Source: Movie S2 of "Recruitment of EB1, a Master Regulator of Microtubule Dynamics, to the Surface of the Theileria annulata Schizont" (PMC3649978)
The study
The schizont stage of Theileria annulata lives free in the cytoplasm of cattle leukocytes and associates with host microtubules. The authors ask whether p104, a parasite protein containing a short SxIP sequence motif of the kind found in partners of the microtubule-associated protein EB1, can interact with the host microtubule machinery, and which part of p104 matters.

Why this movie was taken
To examine a smaller piece of p104 in living cells. COS-7 cells (monkey kidney line, not infected with the parasite) were transfected to express residues 521-634 of p104 (114 amino acids, including the motif) fused to GFP. The single greyscale panel shows GFP fluorescence, so brightness reports where the fusion protein is; microtubules are not separately labelled. The methods give widefield time-lapse at 2 s intervals for 2 min with a 60x objective; this file has 28 frames, with no clock or scale bar seen in the frames supplied, so its exact timing is unsure.

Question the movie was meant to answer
How is this p104 fragment distributed in a living COS-7 cell, and does that distribution change over time?

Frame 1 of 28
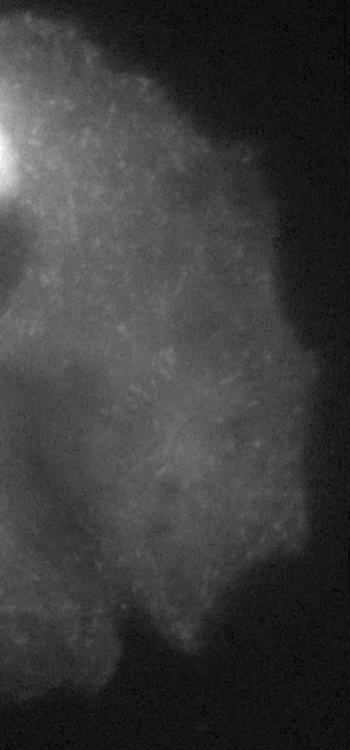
This flat, well-spread COS-7 cell is making a 114-residue piece of p104 fused to GFP, with no parasite present, so any ordered pattern must come from the fragment meeting the host cell's own proteins. In mammalian cells generally, microtubules grow and shrink mostly at their plus ends. EB1 recognises the newly added, GTP-like tubulin there and releases as that lattice matures, so it forms a short comet behind each growing tip. Proteins with an SxIP motif in a suitable basic, disordered stretch dock onto EB1's C-terminal domain and ride along. The movie asks whether this fragment is enough for that, or whether it stays soluble or coats whole microtubules.

At this moment much of the fusion protein appears soluble, giving a haze through the cytoplasm out to the lobed margin. Above it stand many faint specks and short dashes, some elongated, scattered from the cell interior to the periphery, and no long continuous filaments are evident. That suits a small bound fraction on plus ends, but vesicles or small aggregates could look similar in a still; directed movement would separate them. The intense patch at the cropped edge is unidentified. It may be one side of the nucleus, since a shorter p104 piece fused to GFP fills what is probably the nucleus in another movie of this study; thick perinuclear cytoplasm is the main alternative.

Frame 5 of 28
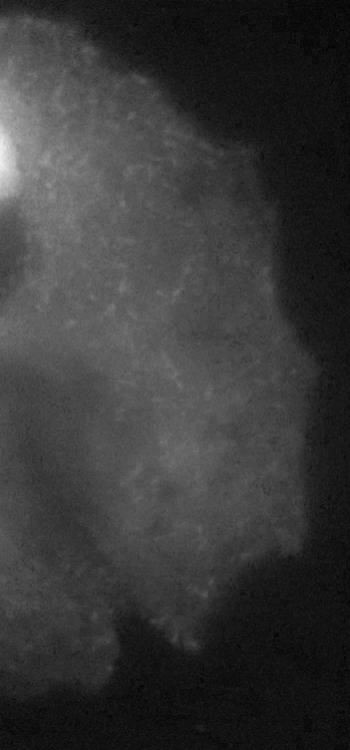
The bound fraction of the p104 fragment is turning over quickly while the cell itself holds still, and its sites move outward as they turn over. Across these few frames the margin, the soluble haze and the intense patch barely change, yet most specks and dashes in the cytoplasm are replaced by others in new places. That argues against fixed aggregates or a stable coat along whole microtubules, and fits short-lived sites such as growing plus ends, where EB1 binding sites appear at the tip and vanish behind it as the lattice matures.

Most specks are hard to follow singly, but taken together they step toward the nearest cell edge: the pattern matches the following frames about 1.6 times better when shifted outward than inward. Random replacement would show no such preference, whereas microtubules growing toward the periphery would. Short dashes also become clearer near the upper shoulder, some lying along the cell edge, and at the tip of the lower lobe. Probably these are microtubule ends reaching the periphery, where in other flat cells they often bend along the membrane or stall. Vesicles carried outward by motors remain possible.

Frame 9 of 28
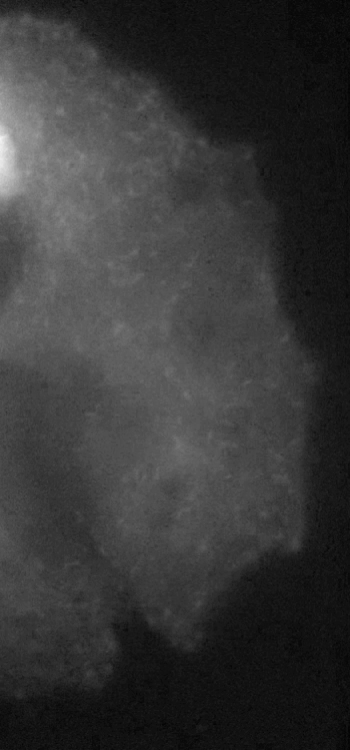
The p104 fragment is in a steady state: its bound sites keep being replaced and keep stepping outward, while the soluble pool and the cell outline stay much the same. The bright dashes at the tip of the lower lobe fade over these frames, and short, partly curved dashes now stand out in the mid-cytoplasm and near the upper shoulder, with specks still widely scattered. Local loss beside new appearance argues against gradual aggregation, which should leave persistent, brightening spots.

A likely reading is that microtubule ends reaching the lobe margin paused or began shrinking. In other cells, EB1 and its cargo leave an end when growth stops, because no fresh GTP-like lattice is added. The released fragment would rejoin the soluble pool, available to EB1 on other growing ends. As a population the sites match later frames about twice as well when shifted toward the margin as away from it, as growing ends should. Microtubules are unlabelled, so shrinkage at the lobe tip is not shown, and loss of focus could contribute there.

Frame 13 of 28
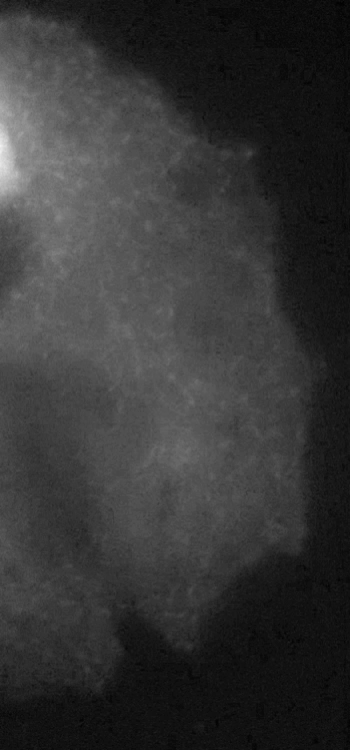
The p104 fragment keeps switching between a large soluble pool and brief binding sites. One pair of dashes in the mid-cytoplasm persists into the next frame, where one looks longer, then fades and is no longer recognisable by frame 12. Other short dashes appear meanwhile beside the intense patch and along the upper margin, so binding sites are being lost and formed locally throughout the cell.

If these are EB1 comets, two turnovers are probably combined. In other cells, individual EB1 molecules and SxIP partners exchange rapidly, while the comet lasts as long as its microtubule keeps adding fresh tubulin. Weak, rapid binding would also explain the strong haze: in HeLa cells a micromolar-affinity SxIP peptide stayed almost wholly cytosolic, with only a few faint comets (PMC12695022).

A spot at the corner of the upper shoulder becomes clearer in the last two frames. It may be a microtubule end reaching the edge, but a thickened membrane fold would look similar. No long filaments stand out, so lattice coating or bundling remains unsupported. The sites as a group continue to shift toward the margin, more than twice as strongly as inward, which favours growing ends over random replacement.

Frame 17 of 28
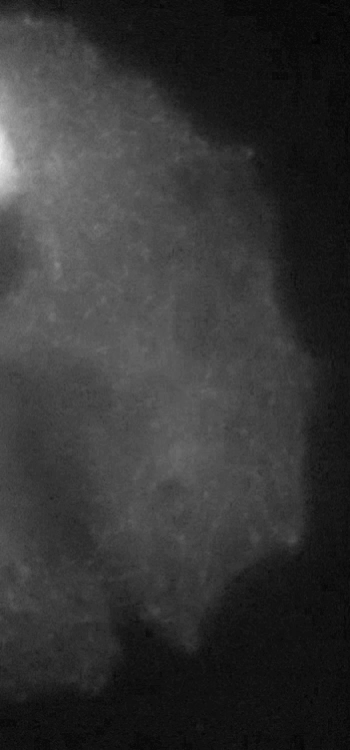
The p104 fragment now shows a comet that can be followed by eye, in line with the outward shift of the whole population. A dash in the upper mid-cytoplasm travels toward the lower lobes across all five frames, stepping roughly a third of its own length per frame. By frames 15 and 16 its brighter end leads and a fainter tail trails behind. That is how a growing microtubule end carrying EB1 and its cargo should look, because the youngest lattice binds most; a vesicle hauled by a motor could move this way but would not be expected to leave such a tail.

Not every site is so mobile. A streak below the intense patch stays in nearly the same place from frame 14 onward and by frame 16 has become a longer, thin curved line, possibly because successive ends use one track, or because some fragment binds weakly along one microtubule. At the periphery, the shoulder spot remains and the lower outer corner brightens by frame 17, perhaps as ends reach it, although folded membrane or a focus change could do the same. The soluble haze persists, and coating of microtubules in general is still not seen.

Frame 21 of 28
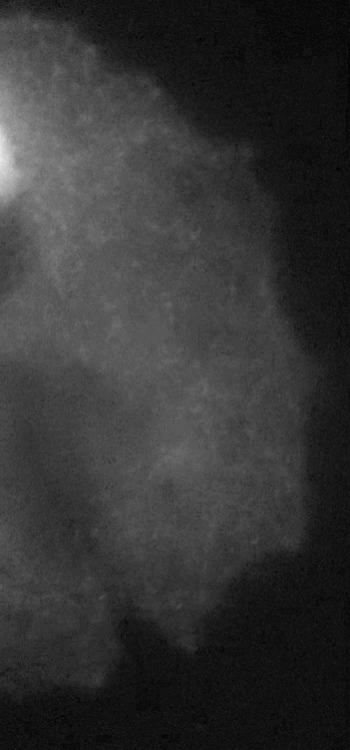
The p104 fragment is now leaving some of the sites that seemed most stable, so even these look like temporary docks. The streak below the intense patch shifts in shape and has lost about a third of its contrast by frame 21, while the lower outer corner and the shoulder spot dim. A lasting membrane fold at the edge becomes less likely, although slight defocus could contribute to the dimming.

New sites form over the same interval: a small bent or forked mark in the upper mid-cytoplasm, specks deeper toward the lower lobes, and a spot just inside the upper margin in frames 19-21. In frames 20 and 21 a faint, nearly straight thread also emerges in the lower lobe, running toward its edge. It could be several ends following one track, or weak binding along a microtubule. The haze remains similar, so the fragment is probably being redistributed rather than depleted.

The sites still shift toward the margin about 1.7 times as strongly as away from it. In other mammalian cells, ends advance a few tenths of a micrometre per second (about 0.33 in HT-1080 cells, PMC8606533), so after several seconds a comet can lie beyond its former position, which would explain the near-complete replacement.

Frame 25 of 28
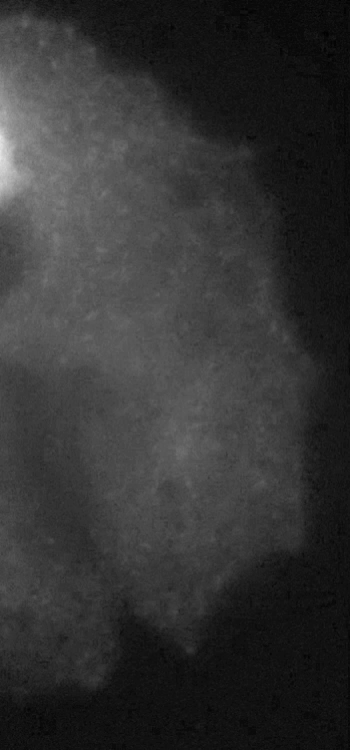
The p104 fragment keeps redistributing among brief binding sites, with no lasting settlement on microtubules and no aggregation. The forked mark in the upper mid-cytoplasm is gone, and short dashes appear at different places along the outer margin, leaving a few specks there by frame 25. The faint thread in the lower lobe is clearest in frames 22 and 23 and has largely gone by frame 25, so even this filament-like binding is temporary. The shoulder spot, dim earlier, brightens again in frames 22 and 23 and then fades, as expected if new ends arrive at the same corner in turn; a focus change is the alternative. The soluble haze and cell outline hold nearly steady.

Sites also differ in lifetime. Between the intense patch and the upper margin, two blurred spots stay almost in place in frames 22 and 23; one is gone by frame 24 while the other fades into a vague streak. A nearby dash shifts only slightly, then is lost. Slow or pausing microtubule ends could do this, since in other cells EB1 drops off once growth stops, but so could vesicles. The net outward shift of the sites continues, which supports plus-end tracking; proof that EB1 is the carrier would need labelled EB1 or a mutated SxIP motif.

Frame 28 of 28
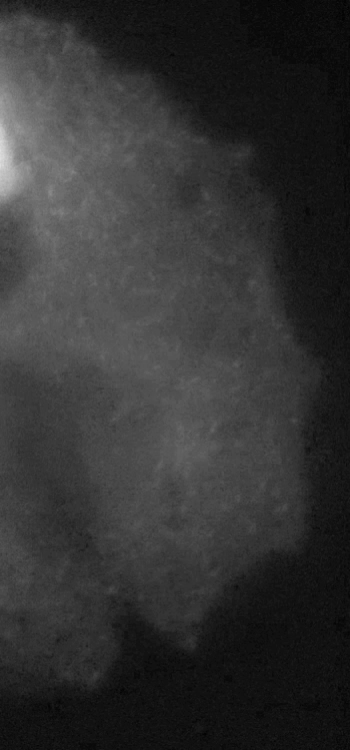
The p104 fragment ends the movie as it began, mostly soluble with a small bound fraction that keeps changing sites. A slanted dash near the upper margin shows in frame 27 and is gone by frame 28, when short dashes stand out beside and just below the intense patch where none were distinct one frame earlier. A faint spot stays near the tip of the lower lobe, so not every peripheral site turns over equally fast; ends may reach that tip repeatedly, or thicker membrane there may hold more soluble protein.

Across the movie, the fragment has neither coated microtubules generally nor gathered into growing aggregates; the two thread-like lines that formed, below the intense patch and in the lower lobe, were both transient. Its sites moved toward the margin in every part of the movie, almost twice as strongly as inward. Probably its SxIP motif lets these 114 residues join EB1 on growing ends, with weak, reversible binding leaving most of it in the cytoplasm. If so, no other parasite protein is needed, since none is present. Rapid turnover and net outward travel are well supported here, but dependence on EB1 or the motif is untested in this cell.

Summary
In mammalian cells, EB1 recognises fresh tubulin at growing microtubule ends, and SxIP proteins can dock onto it. This p104 fragment probably joins that cycle: molecules bind an end weakly, release, and rejoin a large soluble pool. Timing is uncertain; at the stated 2 s interval, 28 frames span about 54 s.

Throughout, the fragment formed a cytoplasmic haze with faint specks and short dashes, and these sites moved toward the cell margin. Most were replaced between frames 1 and 5 (0-8 s), and lobe-tip dashes faded by frame 9 (16 s), while short curved dashes appeared in mid-cytoplasm. One dash with a trailing tail moved toward the lower lobes in frames 13-17 (24-32 s). A curved line formed below the intense patch by frame 16, then weakened. Corner spots were bright around frame 17 and dimmer by frame 21 (40 s); the shoulder spot returned in frames 22-23. A faint thread in the lower lobe was clearest in frames 21-23 (40-44 s) and largely gone by frame 25 (48 s). New dashes were still appearing near the intense patch at frame 28 (54 s), with the cell outline nearly unchanged.

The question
The movie largely answers it. The fragment is mostly diffuse, with a small fraction in scattered specks and short dashes, and this bound distribution changes continually while the overall pattern persists. The change is directed: in every part of the movie the pattern matches following frames better when shifted toward the margin than away from it, about 1.8-fold overall, and this preference disappears if frame order is scrambled. EB1-GFP in the companion movie of an infected cell shows the same kind of outward flow. Plus-end tracking is therefore the best explanation, which would make these 114 residues sufficient without other parasite proteins. Outward vesicle transport is not fully excluded, microtubules and EB1 are unlabelled here, and the movie does not test whether the SxIP motif is required.

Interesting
First, the fragment brightens at corners of the cell edge (shoulder and lower outer corner, frame 17), then dims, and the shoulder brightens again in frames 22-23. Microtubule ends may be captured repeatedly there, perhaps near adhesions; folded membrane or focus is an alternative. Confidence is low to moderate. Imaging with labelled tubulin, an adhesion marker and a membrane dye would test it.

Second, the soluble pool far exceeds the bound fraction. Binding may be weak, or overexpressed fragment may saturate EB1. I am confident of the haze, unsure of its cause. In HeLa cells, single SxIP peptides stayed mostly cytosolic even when affinity was raised, while a dimeric version labelled most EB1 comets (PMC12695022). Adding a dimerising domain, comparing expression levels and photobleaching recovery would test whether p104 is limited in the same way.

Third, the intense patch persists at the cropped edge in every frame, and nearby sites move away from it. It could be the nucleus, since a shorter p104 piece fills what is probably the nucleus in another movie of the study, or thick cytoplasm around a centrosome or Golgi where many microtubules start. Confidence in any identity is low. DNA, centrosome and Golgi labels in an uncropped field would settle it.

